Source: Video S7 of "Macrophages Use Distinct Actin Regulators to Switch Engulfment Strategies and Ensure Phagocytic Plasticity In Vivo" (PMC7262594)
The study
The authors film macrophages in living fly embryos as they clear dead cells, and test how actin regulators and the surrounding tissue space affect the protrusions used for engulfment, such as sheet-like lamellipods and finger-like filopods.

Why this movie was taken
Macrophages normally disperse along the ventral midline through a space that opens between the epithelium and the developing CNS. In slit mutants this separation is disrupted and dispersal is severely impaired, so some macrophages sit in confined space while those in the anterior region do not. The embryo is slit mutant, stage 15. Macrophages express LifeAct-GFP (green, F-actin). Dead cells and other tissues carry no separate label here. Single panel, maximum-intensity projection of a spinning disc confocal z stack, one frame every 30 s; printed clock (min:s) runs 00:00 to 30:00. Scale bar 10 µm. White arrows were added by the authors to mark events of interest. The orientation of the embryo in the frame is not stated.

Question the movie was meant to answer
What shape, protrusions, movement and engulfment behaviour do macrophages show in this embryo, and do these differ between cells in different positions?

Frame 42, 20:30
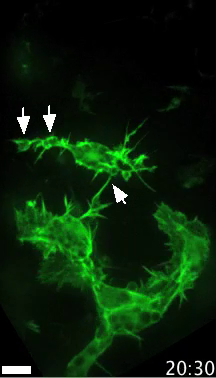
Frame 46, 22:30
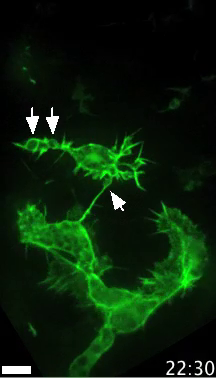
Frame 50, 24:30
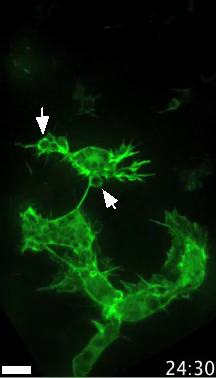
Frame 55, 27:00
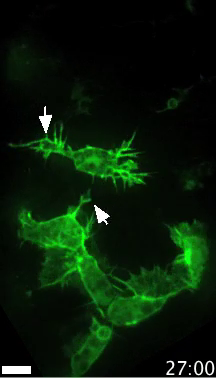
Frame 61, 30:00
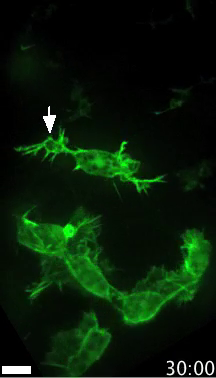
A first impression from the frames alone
A ring forms on the cell-cell contact and leaves with the other macrophage. Seen: a teardrop hollow appears on the bridge just outside the isolated cell at about 22:00, rounds to nearly 4 µm by 23:30, sits on the bridge end at 25:30, then retreats with the polarised cell's filopod from 26:00. A smaller hollow remains inside the isolated cell. Inference: this could be cargo passed or taken between macrophages, a contest for one corpse, nibbling of a neighbour's membrane (trogocytosis), or the polarised cell's own cup at its filopod tip. Any of these would be a notable use of a filopodial bridge.

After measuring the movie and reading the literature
Macrophage plucks a particle beside its neighbour
In one fly embryo, a macrophage's thin finger stayed joined to a neighbouring macrophage for about 13 minutes, a small hollow ring appeared at the join, and the finger pulled away carrying the ring; this is probably ordinary finger-style engulfment that happened at a neighbour's edge.

The decisive tests cannot be run here: there is one colour, no corpse label and no z stack. What follows is one event in one pair of cells.

The first reader saw a hollow ring form where a polarised macrophage's filopod touches an isolated, constricted macrophage in a slit mutant embryo, then leave with the polarised cell. The pixels agree. The bridge begins at 12:00 as two filaments, one from each cell, and is continuous from 13:00. A hollow of about 3 µm lies at the isolated cell's edge where the bridge lands, in most frames from 13:30 to 22:30. From 21:30-22:00 a second hollow appears just outside that edge, and both are visible until 22:30. The second measures 3.5-3.8 µm at 23:30-25:00, with contrast far above bare shaft. It touches the neighbour at 25:30, keeps a faint strand at 26:00, is free at 26:30 and retreats at about 3-4 µm/min. At 27:00 it opens into a fork. A ring at the polarised cell one minute later may be the same particle, but that link is a guess by position.

What is it? After the break the ring belongs to the polarised cell's filopod; before that its owner is unknown. Rings or cups on one cell's stalk appear in 3 of 5 other movies, including around labelled debris and Annexin V-positive corpses. So the simplest reading, about 75%, is a phagocytic cup at a filopod tip, taking a particle at the neighbour's margin. A bite of the neighbour is weakly disfavoured: the lumen is dark in frames 49-51 but brighter in 48 and 52-54. Transfer is disfavoured because the neighbour's hollow is still there when the new one appears. An empty curled tip remains possible, since the ring opens. A contest for one corpse fits the two-sided bridge and last strand, but 0 of 5 other movies show a ring drawn off another macrophage.

The source paper already marks this event: its Video S7 legend describes a phagocytic filopod from the normal macrophage reaching near the constricted cell, and the arrow follows this ring. The passages, Fig. S1 and Fig. 4 do not discuss contact with the neighbour or the paired hollows. Contest and tethered hand-over are known between other phagocytes. The ring is real and probably ordinary; only the neighbour contact is extra, and its meaning is untested.

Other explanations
1. Both macrophages reaching for one corpse or cluster (contest), about 8%. For: two-sided start, adjacent hollows in frames 44-46, last strand in frame 53. Against: no single particle is shown held by both; 0 of 5 other movies show it. Decisive test not available.
2. Engulfed cargo passed or taken from the isolated cell, about 4%. For: a hollow was at the landing point for about 8 min before. Against: it is still there when the new one appears, and no crossing is seen; 30 s frames and projection could miss it, and the earlier hollow is lost after frame 47.
3. Nibbling of the neighbour (trogocytosis), about 3%. Against: a bite of cytoplasm should be GFP-bright, but the lumen is 41-53 in frames 49-51 against 85-128 in the body. This test is weak: the ring is thinner than the cell body in projection, the lumen reaches 62-79 in other frames and is above background, and a membrane-only bite would pass it.
4. Empty curled or forked filopod tip, about 10%. For: it opens to a fork in frame 55 and contrast is lost from frame 54. Against: a round ring for about 2 min, and a bright ring later at the cell. Not excluded.
5. Overlap in depth: may produce the apparent contact with the neighbour, but not the ring, which moves with the filopod across dark background.

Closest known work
Nearest: PMC7262594 (opened), the source: same event, called a phagocytic filopod reaching near the constricted cell. Left over: only the description of contact, two-sided start and paired hollows, in one event.
PMC10820749 (opened, passages): zebrafish Müller glia hand dying cells to microglia, wrestle over one target and pass cargo sideways. Same idea of phagocytes contesting cargo; differs in cell type and in having labelled target and cells.
PMC6746390 (opened, passages): fungal spores shuttled from neutrophil to macrophage through a tethered contact. Differs in cargo and in labelled donor and recipient.
PMC10585809 (opened, passages): vesicles on macrophage filopod tips, 0.5-1.5 µm; smaller, mammalian.
PMC7612538 (opened, no match for transfer, compete or exchange words): efferocytosis tracking in fly embryos.
PMC4398973 (search opening only): fly hemocyte collisions, a precedent for direct contacts.

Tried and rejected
Is the new ring the earlier hollow pulled out? Both are seen in frames 44-46, so not a simple move; but the earlier one is lost after frame 47.
Is the ring noise? Bare-shaft null near zero, so no; the fit fails in frames 44-47 and 54-55.
Lumen darkness against trogocytosis: weakly against, because frames 48 and 52-54 are brighter.
Shaft brightness as a clue to where one cell's filopod ends: the minimum lies near the tip (0.78-0.92) both before and after release, so uninformative.
Ring template on the isolated cell's left-hand rings: it failed (scores 0.5-4.0) because my coordinates missed them, so it is not a positive control and no size comparison is claimed.
mmc7 cup: its stalk swings against a neighbour's sheet after the cup formed on one stalk; not counted as a repeat.

